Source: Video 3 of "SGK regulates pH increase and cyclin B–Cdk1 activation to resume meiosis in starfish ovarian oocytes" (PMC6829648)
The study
Fully grown oocytes of the starfish Asterina pectinifera are arrested in prophase of meiosis I and have a large nucleus, the germinal vesicle. The hormone 1-methyladenine (1-MA) makes them resume meiosis. The authors study how intracellular pH is controlled during this process and what it does.

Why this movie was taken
It is one of a set comparing oocytes in ordinary artificial seawater with oocytes held at pH 6.7, 7.0 or 7.2. Here isolated oocytes were placed in sodium-free seawater containing ammonium acetate to hold intracellular pH at about 7.0, close to that of isolated oocytes before hormone, and then given 1-MA. Single-panel, label-free differential interference contrast (DIC) imaging at 23°C, focused on the equatorial plane of the germinal vesicle; focus was not changed. One frame every 10 s. The printed clock counts from 1-MA treatment, from -3 min to 1 h 20 min. Scale bar 25 µm.

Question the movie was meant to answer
What happens, and when, to the germinal vesicle and the surrounding cytoplasm after 1-MA when intracellular pH is held at about 7.0?

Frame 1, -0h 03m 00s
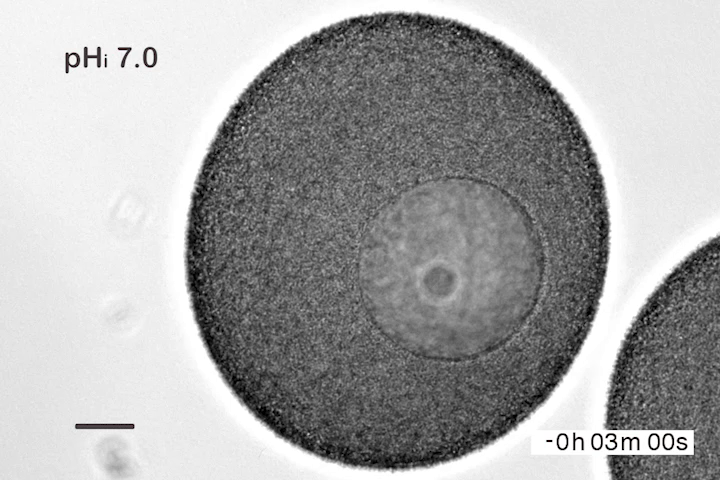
The oocyte is at rest in prophase I arrest, with its cyclin B–Cdk1 held inactive. Its germinal vesicle is intact, about 80 µm across in a cell of roughly 180–195 µm. A continuous smooth rim marks the nuclear envelope, which keeps the yolk-granule-packed cytoplasm out of the clearer nucleoplasm. One compact nucleolus remains, as expected before maturation. The nucleus lies off-centre, closest to the cortex on the side facing the neighbouring oocyte, which is probably the animal pole, where polar bodies would later form.

From other work, 1-MA acts at the oocyte surface through G-protein βγ and PI3K to activate the kinase SGK; the related kinase Akt was once given this role but does not switch on Cdk1 in vivo (PMC7072822). SGK shifts the balance between Cdc25 and Myt1 so that cyclin B–Cdk1 switches on and the germinal vesicle breaks down. It also normally raises intracellular pH through sodium–proton exchange. Here, sodium-free seawater removes the exchanger's driving gradient, while ammonium acetate sets pH near 7.0, so the hormone signal can be tested without the usual alkalinisation.

The envelope and nucleolus are therefore the readouts: does the envelope fail, when, and do nuclear contents and cytoplasm then mix normally? Before hormone, the intact envelope shows that the clamp has not itself triggered breakdown. DIC cannot report pH or kinase activity directly.

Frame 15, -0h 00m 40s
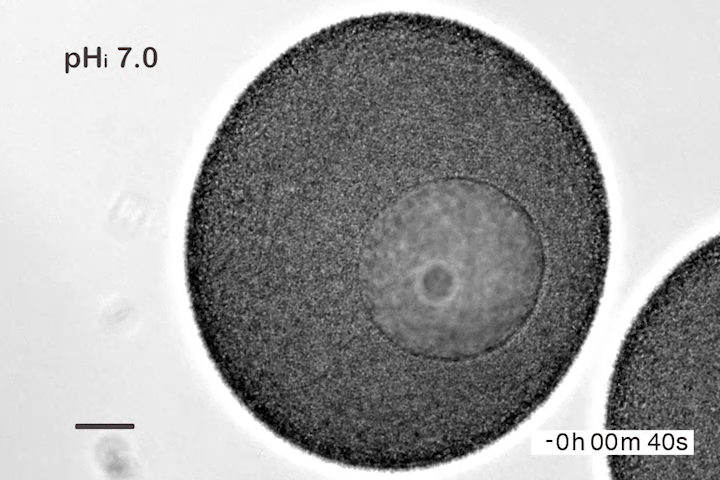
The oocyte stays arrested in prophase I through the rest of the pre-hormone baseline, with no visible structural change over these 2 min 20 s. The nuclear envelope keeps its smooth, unbroken outline and the germinal vesicle its size and off-centre position. The nucleolus remains compact, and yolk granules are still excluded from the nucleoplasm. The faint mottling inside the nucleus varies slightly from frame to frame without any trend, which probably reflects small movements of nuclear material rather than a step toward maturation.

This steadiness means that sodium-free, ammonium acetate seawater neither visibly swells or shrinks the nucleus nor starts breakdown over this short window. Cdk1 is therefore presumably still held inactive by Myt1's inhibitory phosphorylation, although DIC cannot show that. With 1-MA due in 40 s, the baseline is stable enough for later changes in the envelope or nucleolus to be timed against hormone addition.

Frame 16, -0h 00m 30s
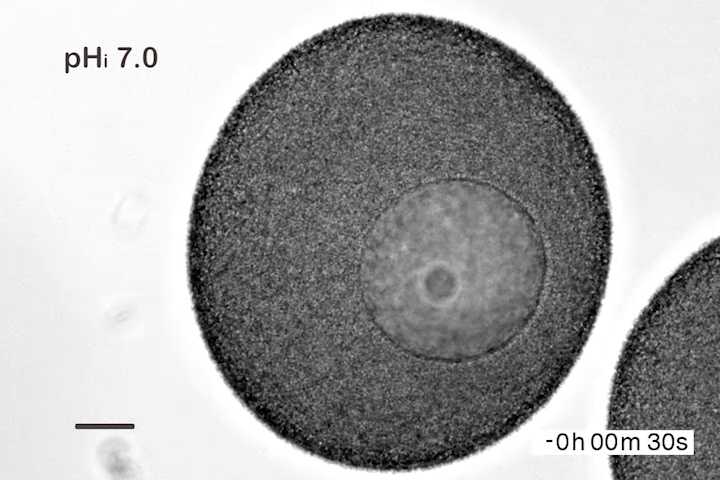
The oocyte remains in prophase I arrest, and nothing in its structure changed over these 10 s. The nuclear envelope is still a continuous rim, the nucleolus is compact, and the yolk granules stay outside a germinal vesicle of unchanged size. The oocyte, its nucleus and the neighbouring cell all shifted together by about 1 µm. This is therefore passive displacement, probably from slight flow or handling of the chamber, and not nuclear migration or cortical contraction.

The printed clock is still 30 s before 1-MA, so hormone signalling should not have begun, and the steady nucleus fits with cyclin B–Cdk1 still being held inactive. Later movement of the nucleus should be judged against the cell's own cortex, because the whole cell can drift.

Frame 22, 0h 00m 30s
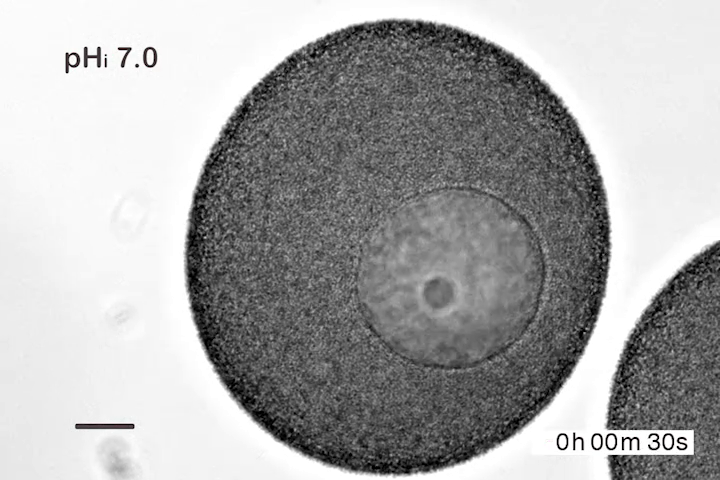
The oocyte has now been exposed to 1-MA for 30 s, and its prophase-arrest structure is still intact. The nuclear envelope remains a smooth, continuous rim around a germinal vesicle of unchanged size, yolk granules stay outside it, and the nucleolus is compact. From other work, the earliest hormone steps (Gβγ, PI3K, then SGK) begin at the plasma membrane and need many minutes to activate enough cyclin B–Cdk1 for breakdown. Signalling may therefore have started, but DIC would not show it.

From about the time of hormone addition, the oocyte drifted by about 2 µm, its nucleus by about 3 µm and its nucleolus by nearly 4 µm in the same direction, while the neighbouring oocyte moved under 1 µm. The added solution probably nudged the cells. The nucleolus now also looks darker. A small roll or tilt of this cell, changing its position relative to the fixed focus, explains the larger movement deeper inside better than active nuclear migration or nucleolar change.

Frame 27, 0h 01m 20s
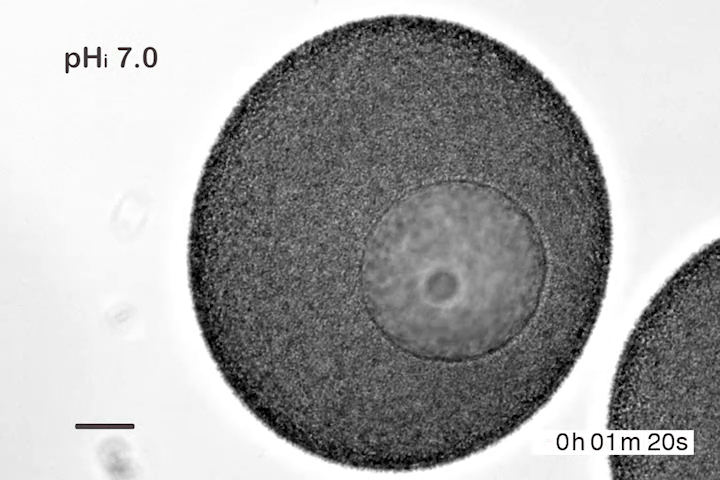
The oocyte is still structurally arrested 80 s after 1-MA. The nuclear envelope forms an unbroken rim, the germinal vesicle keeps its size of about 80 µm, and no yolk granules have entered the nucleoplasm. This fits a signal that, from other work, must pass from surface receptors through SGK to the Cdc25–Myt1 balance before enough cyclin B–Cdk1 is active to dismantle the envelope (PMC7072822). The lack of change therefore says nothing yet about whether pH 7.0 permits or blocks that relay.

Mainly in the last 20–30 s, the whole cell shifted about 2 µm and the nucleus about 3 µm, back toward where they lay before hormone, while the nucleolus lost the extra contrast it had at 30 s. Its outline stays round and its size similar, so it is not dissolving. The cell probably rolled slightly back, placing the nucleolus differently relative to the fixed focus. The reversal supports the earlier reading that its darkening was optical and not a hormone response.

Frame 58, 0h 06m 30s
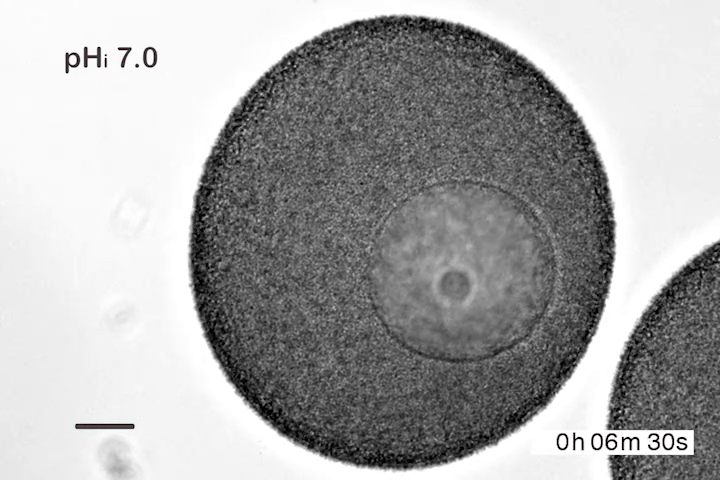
The oocyte still shows no germinal vesicle breakdown 6.5 min after 1-MA. The nuclear envelope remains round and closed, the nucleus keeps its size, yolk granules stay outside, and the nucleolus is compact. From other work, SGK activation and the shift in the Cdc25–Myt1 balance could already be under way, but too little cyclin B–Cdk1 would yet be active to dismantle the envelope. This delay is therefore still compatible with normal signalling at pH 7.0.

The germinal vesicle moved slowly, by about 3 µm, toward the nearest cortex, while that part of the cell edge moved about 1.5 µm and the neighbouring oocyte stayed put. The nucleolus moved further, about 5 µm, in the same direction. The envelope also looks softer on parts of its rim, and the nucleolus sharper, without any gap or granule entry. A slow roll of the oocyte through the fixed focal plane probably explains all of this, although slight nuclear migration or nucleolar drift cannot be excluded.

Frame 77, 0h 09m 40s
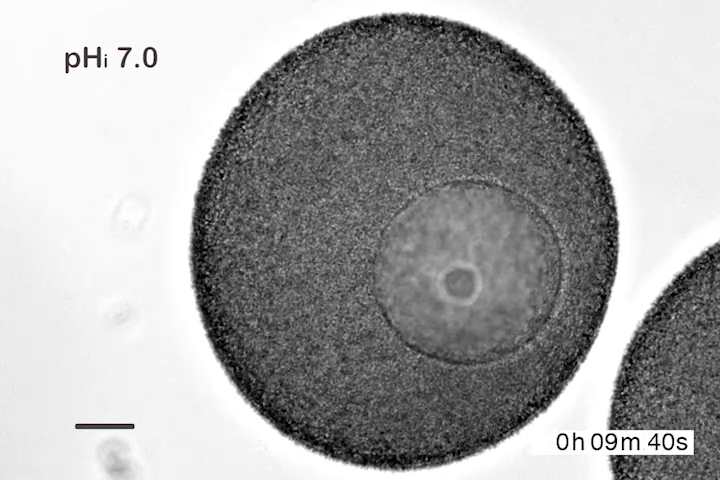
The oocyte is still in the lag before germinal vesicle breakdown, almost 10 min after 1-MA. The nuclear envelope remains a closed, round rim, the nucleus keeps its size, no yolk granules have entered, and the nucleolus stays compact. In other starfish oocytes, breakdown normally starts about 20–25 min after 1-MA (PMC7028370). Cyclin B–Cdk1 may therefore be starting to switch on, but this delay does not yet show whether pH 7.0 supports or slows that step.

The germinal vesicle nearly held its place until about 9 min 10 s, then shifted about 1.5 µm over 30 s. The nearby cell edge and the neighbouring oocyte both moved about 1 µm the same way, while debris on the chamber floor stayed still. Most of this is therefore drift shared by both cells, with at most a slight roll, and not migration of the nucleus inside its cell. The rim around the nucleolus also became bolder, probably because its height changed relative to the fixed focus.

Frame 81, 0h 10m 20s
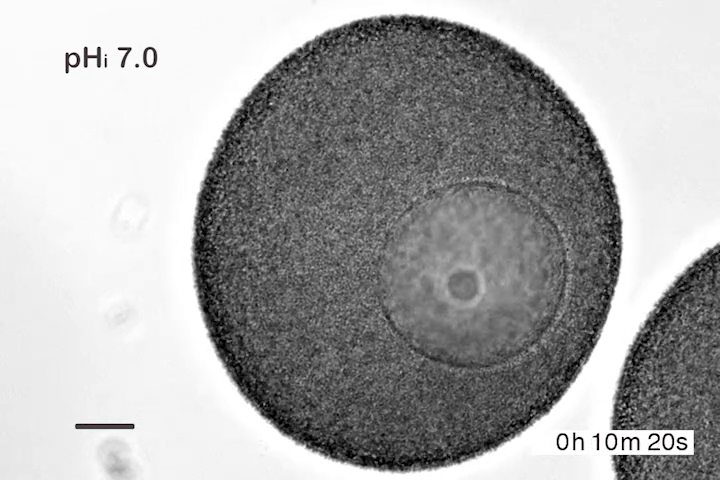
The oocyte remains in the lag before germinal vesicle breakdown at 10 min 20 s after 1-MA. Its nuclear envelope is still a closed, round rim, the germinal vesicle keeps its size, yolk granules stay outside and the nucleolus remains compact. From other work, cyclin B–Cdk1 activation could be building before any structural failure, but the intact envelope neither shows nor rules that out, so the effect of pH 7.0 is still undecided.

Over these 40 s the oocyte and its neighbour drifted gradually the same way by about 1 µm. The nucleus moved roughly 2 µm and the nucleolus about 1.5 µm, leaving the gap between nucleus and nearest cortex almost unchanged. Most of this is therefore passive displacement of both cells, with perhaps a slight roll of this one, which could also soften the envelope's rim on the side facing the cell centre. It is not evidence of active nuclear migration.

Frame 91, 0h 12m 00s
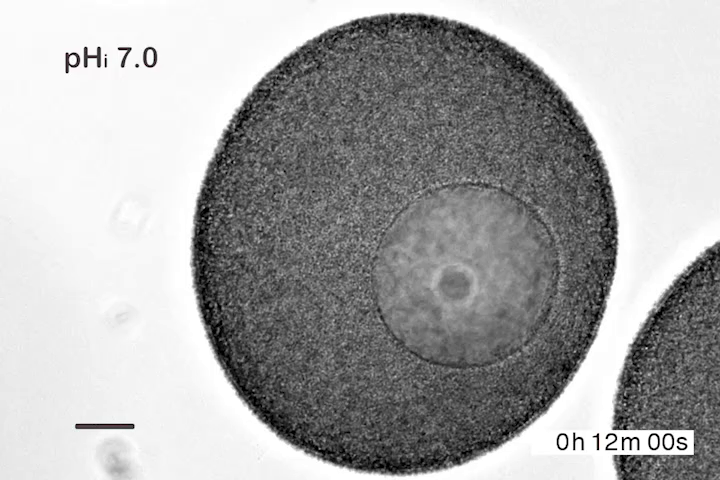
The oocyte is still in the lag before germinal vesicle breakdown, 12 min after 1-MA. Its nuclear envelope remains a closed, round rim, the germinal vesicle keeps its size, no yolk granules have entered and the nucleolus is compact. Whatever cyclin B–Cdk1 is active has not yet visibly dismantled the nucleus, which is still within the lag expected at normal pH.

Mostly after about 11 min 10 s, the germinal vesicle moved back about 2.5 µm from the nearest cortex's side and the nucleolus about 3 µm. The adjacent cell edge retreated about 2 µm and the neighbouring oocyte stayed put, so the gap between nucleus and cortex widened by less than 1 µm. This reversal argues against steady migration toward the presumed animal pole. The cell outline became about 1.5 µm narrower and 2 µm longer. A small roll of a slightly oval cell would explain both the shape and the displacement, although early cortical relaxation is possible.

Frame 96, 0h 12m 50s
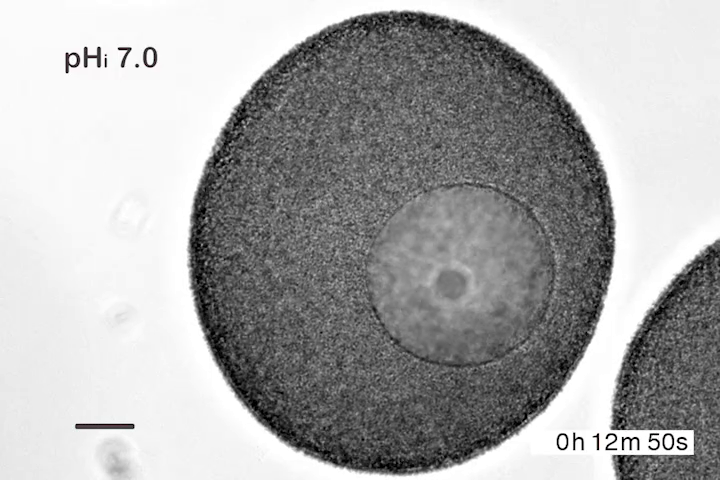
The oocyte is still in the lag before germinal vesicle breakdown, 12 min 50 s after 1-MA. Its nuclear envelope is a closed, smooth rim with no wrinkling or gap, the nucleus stays about 80 µm across, and yolk granules remain excluded. If cyclin B–Cdk1 activation has begun, it has not yet visibly weakened the envelope. This is still too early to judge whether pH 7.0 supports breakdown.

The oocyte and its neighbour drifted together by about 1–1.5 µm, and the nucleus and nucleolus shifted about 1.5 µm the same way. The gap between nucleus and nearest cortex hardly changed, so this is passive displacement of both cells and not nuclear migration. The nucleolus stays as dark, round and compact as before, but its bright surround narrowed. Similar contrast changes have come and gone before, so a changed position relative to the fixed focus explains this better than nucleolar disassembly.

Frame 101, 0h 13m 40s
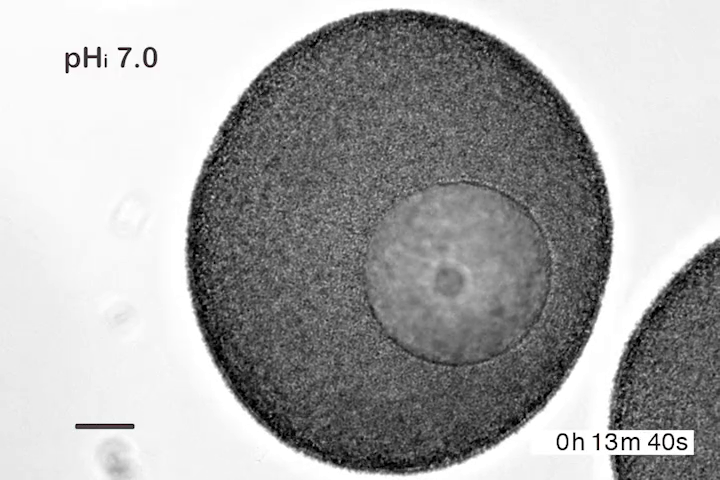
The oocyte is still in the lag before germinal vesicle breakdown, 13 min 40 s after 1-MA. Its nuclear envelope remains a smooth, closed rim around a nucleus of unchanged size, and yolk granules are still kept out of the nucleoplasm. Cyclin B–Cdk1 activity may be rising, but it has not visibly breached the envelope. The lag is still within the usual range, so pH 7.0 cannot yet be called permissive or inhibitory.

The oocyte, its nucleus and the neighbouring oocyte all shifted about 1 µm the same way, leaving the gap between nucleus and nearest cortex almost unchanged, so this is passive drift and not nuclear migration. The nucleolus stays compact, but its edge and bright surround softened slightly over the last 20 s or so. A small change in its height relative to the fixed focus probably explains this, as in earlier reversals. Early nucleolar disassembly would need a continuing loss of size or contrast to be convincing.

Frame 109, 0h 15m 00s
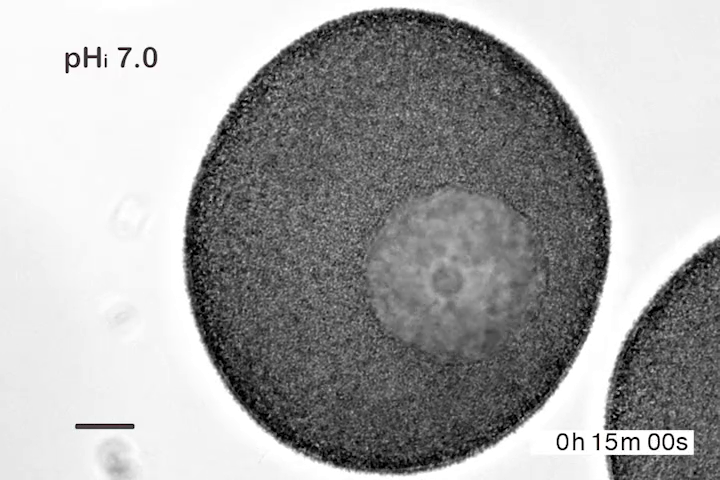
The oocyte has begun germinal vesicle breakdown, about 14.5–15 min after 1-MA. The nuclear envelope was still a closed rim at 14 min 20 s and fainter at 14 min 30 s. By 14 min 50 s much of it had gone, and now only faint traces remain, mainly facing the nearest cortex. The clear nucleoplasm has an irregular border and has narrowed by a few micrometres, so cytoplasm is probably entering at its margin. A roll out of focus is unlikely, because the nucleolus and cell edge stay sharp.

In other starfish oocytes, nuclear pores first come apart and leak, then the envelope fenestrates in a rapid, actin-dependent step. This abrupt loss fits that second step, though DIC does not show pores or actin. Enough cyclin B–Cdk1 has presumably been activated at pH 7.0, without the usual alkalinisation. The nucleolus remains compact and the nucleoplasm is more mottled, so bulk mixing has barely begun.

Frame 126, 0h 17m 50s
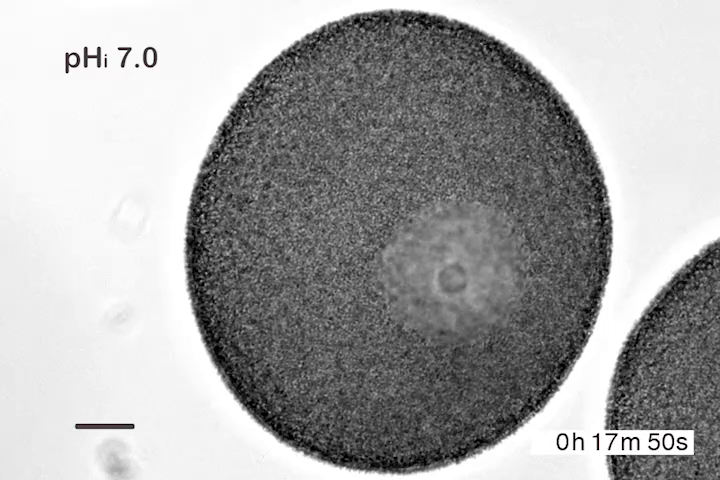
The oocyte is now mixing its two compartments: with the envelope barrier gone, granule-rich cytoplasm is moving into the former germinal vesicle from all around its margin. The clear nucleoplasm has narrowed fairly steadily from about 73–75 to 60 µm, roughly half its volume if near-spherical. Its border is ragged, and the last envelope traces facing the nearest cortex have faded. The cortex-facing side retreated only slightly more, about 8 µm against 6 µm elsewhere. The cell outline moved less than 1 µm, so a roll or whole-cell contraction does not explain the shrinkage.

Entry of granules and outward spread of nuclear material probably both contribute. In other starfish oocytes, a contractile actin network also forms in the nuclear region and gathers chromosomes (PMC5788506), so it might help draw the border inward; DIC cannot separate these. The nucleolus remains round and its outline distinct, but its interior has lost most of its darkness since the envelope failed. It is therefore probably losing or diluting material while keeping its boundary, so its final disassembly lags behind envelope loss. The continued inward advance confirms true breakdown, and at pH 7.0 mixing is proceeding so far.

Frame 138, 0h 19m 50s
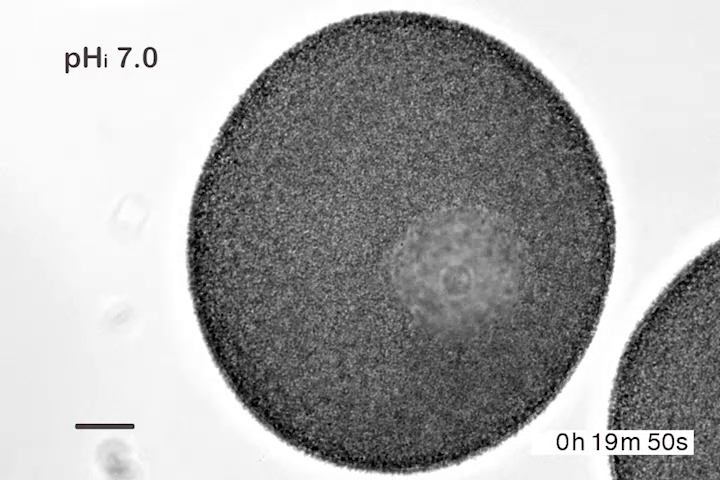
The oocyte keeps mixing cytoplasm into its former germinal vesicle, but more slowly than just after the envelope failed. The clear nucleoplasm narrowed from about 60 to 54 µm, roughly 3 µm per minute against about 5 before. Its border stays ragged and granular, and the retreat now looks slightly greater on the side facing the cell centre than toward the nearest cortex, so the earlier bias has not persisted. The whole cell drifted only about 1 µm, which cannot explain this. Granule entry and dispersal of nuclear material probably continue, with actin-driven gathering still possible.

The nucleolus is now a pale disc, scarcely darker than the nucleoplasm around it, with a thin rim and nearly unchanged size. This continues the paling that began when the envelope failed and has not reversed, unlike the earlier focus-related flickers. With the cell edge still crisp, it probably marks early nucleolar disassembly or dilution of its contents, expected as Cdk1 activity rises. The rim has not yet broken. At pH 7.0, mixing is under way but incomplete.

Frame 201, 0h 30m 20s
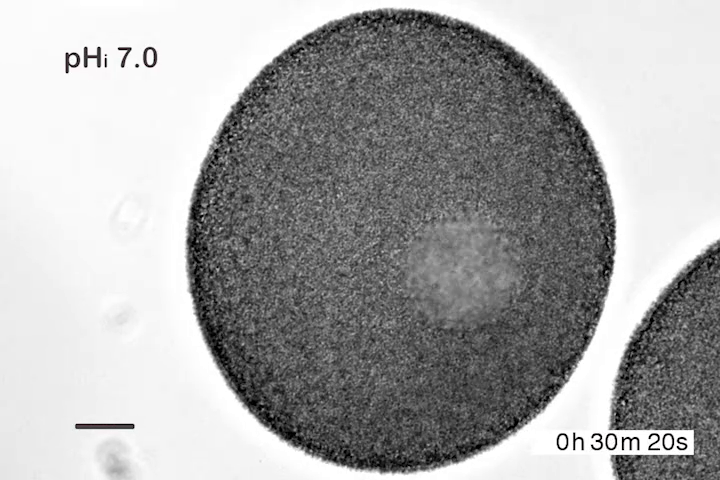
The oocyte has now lost its nucleolus, and the inward retreat of the nuclear border has almost stopped. The nucleolus stayed a pale disc with a crisp bright rim until about 25 min, became slightly smaller, then lost its outline between about 25 min 30 s and 26 min 30 s and has not returned. Its lasting paling followed by shrinkage favours true disassembly, probably driven by Cdk1, over simple movement out of focus. Loss came about 12 min after the envelope failed. Small dark specks appeared beside it from about 25 min and outlasted it by a few minutes; they could be condensed chromosomes or stray granules, which DIC cannot tell apart.

The clear former nuclear region narrowed from about 54 to 47 µm within roughly 2 min, then hardly changed for the next 8 min, keeping its place in an almost unchanged cell. It is now more even, and granules are still largely excluded. Perhaps a residual nuclear gel or actin network hinders their entry. In the ordinary-seawater oocyte of this set, granules had spread through most of the region by 30 min, so at pH 7.0 breakdown proceeded but mixing is lagging.

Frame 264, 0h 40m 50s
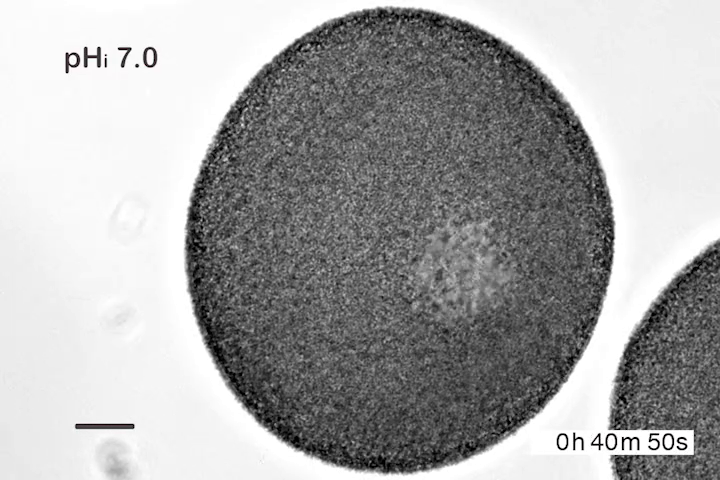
The oocyte is mixing its compartments in a new way: granule-rich material now appears throughout the former nuclear region, where before it mainly pressed in from the margin. At 30 min 20 s this region was fairly even. A few dark specks showed inside by about 34 min, and by 37 min the nucleoplasm had become a patchwork of clear pockets and darker, granular strands, which has grown finer since. The whole region narrowed only from about 47 to 43 µm in a nearly unchanged cell, so its width now understates the mixing.

This weakens my suggestion that a residual gel or actin network excludes granules; it may have loosened, or left gaps they can pass through. Granules above or below a thinning clear region could also be coming into view. At pH 7.0, mixing therefore continues about 26 min after the envelope failed. Neither spindle nor chromosomes are discernible, so their fate remains unknown.

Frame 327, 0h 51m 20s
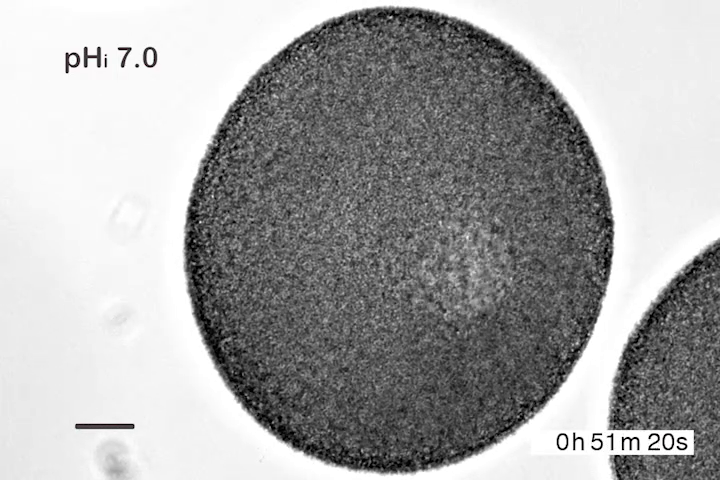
The oocyte is still blending its former nuclear contents into the cytoplasm, now by gradual local mixing and no longer by a retreating border. The clear pockets have become smaller and fainter, and granules are spread more evenly between them, so the region increasingly resembles ordinary cytoplasm. By about 48 min its fine granularity already matches that of the cytoplasm, although it is still paler. Its width has hardly changed, at a little over 40 µm with a less definite edge, and it has stayed in place within a steady cell. The loss of contrast was slow, with no sudden step.

Granules probably keep dispersing inward as residual nuclear material spreads out, with diffusion and small cytoplasmic movements perhaps enough to drive this. That further weakens the idea of a lasting gel or actin barrier. Yet a distinct patch remains about 36 min after the envelope failed, whereas in the ordinary-seawater oocyte of this set it had disappeared by about 38 min after 1-MA. Mixing at pH 7.0 is therefore slow, at least in this pair of cells.

No polar body has formed in view and no spindle can be identified, so this movie does not yet show whether meiosis I is progressing.

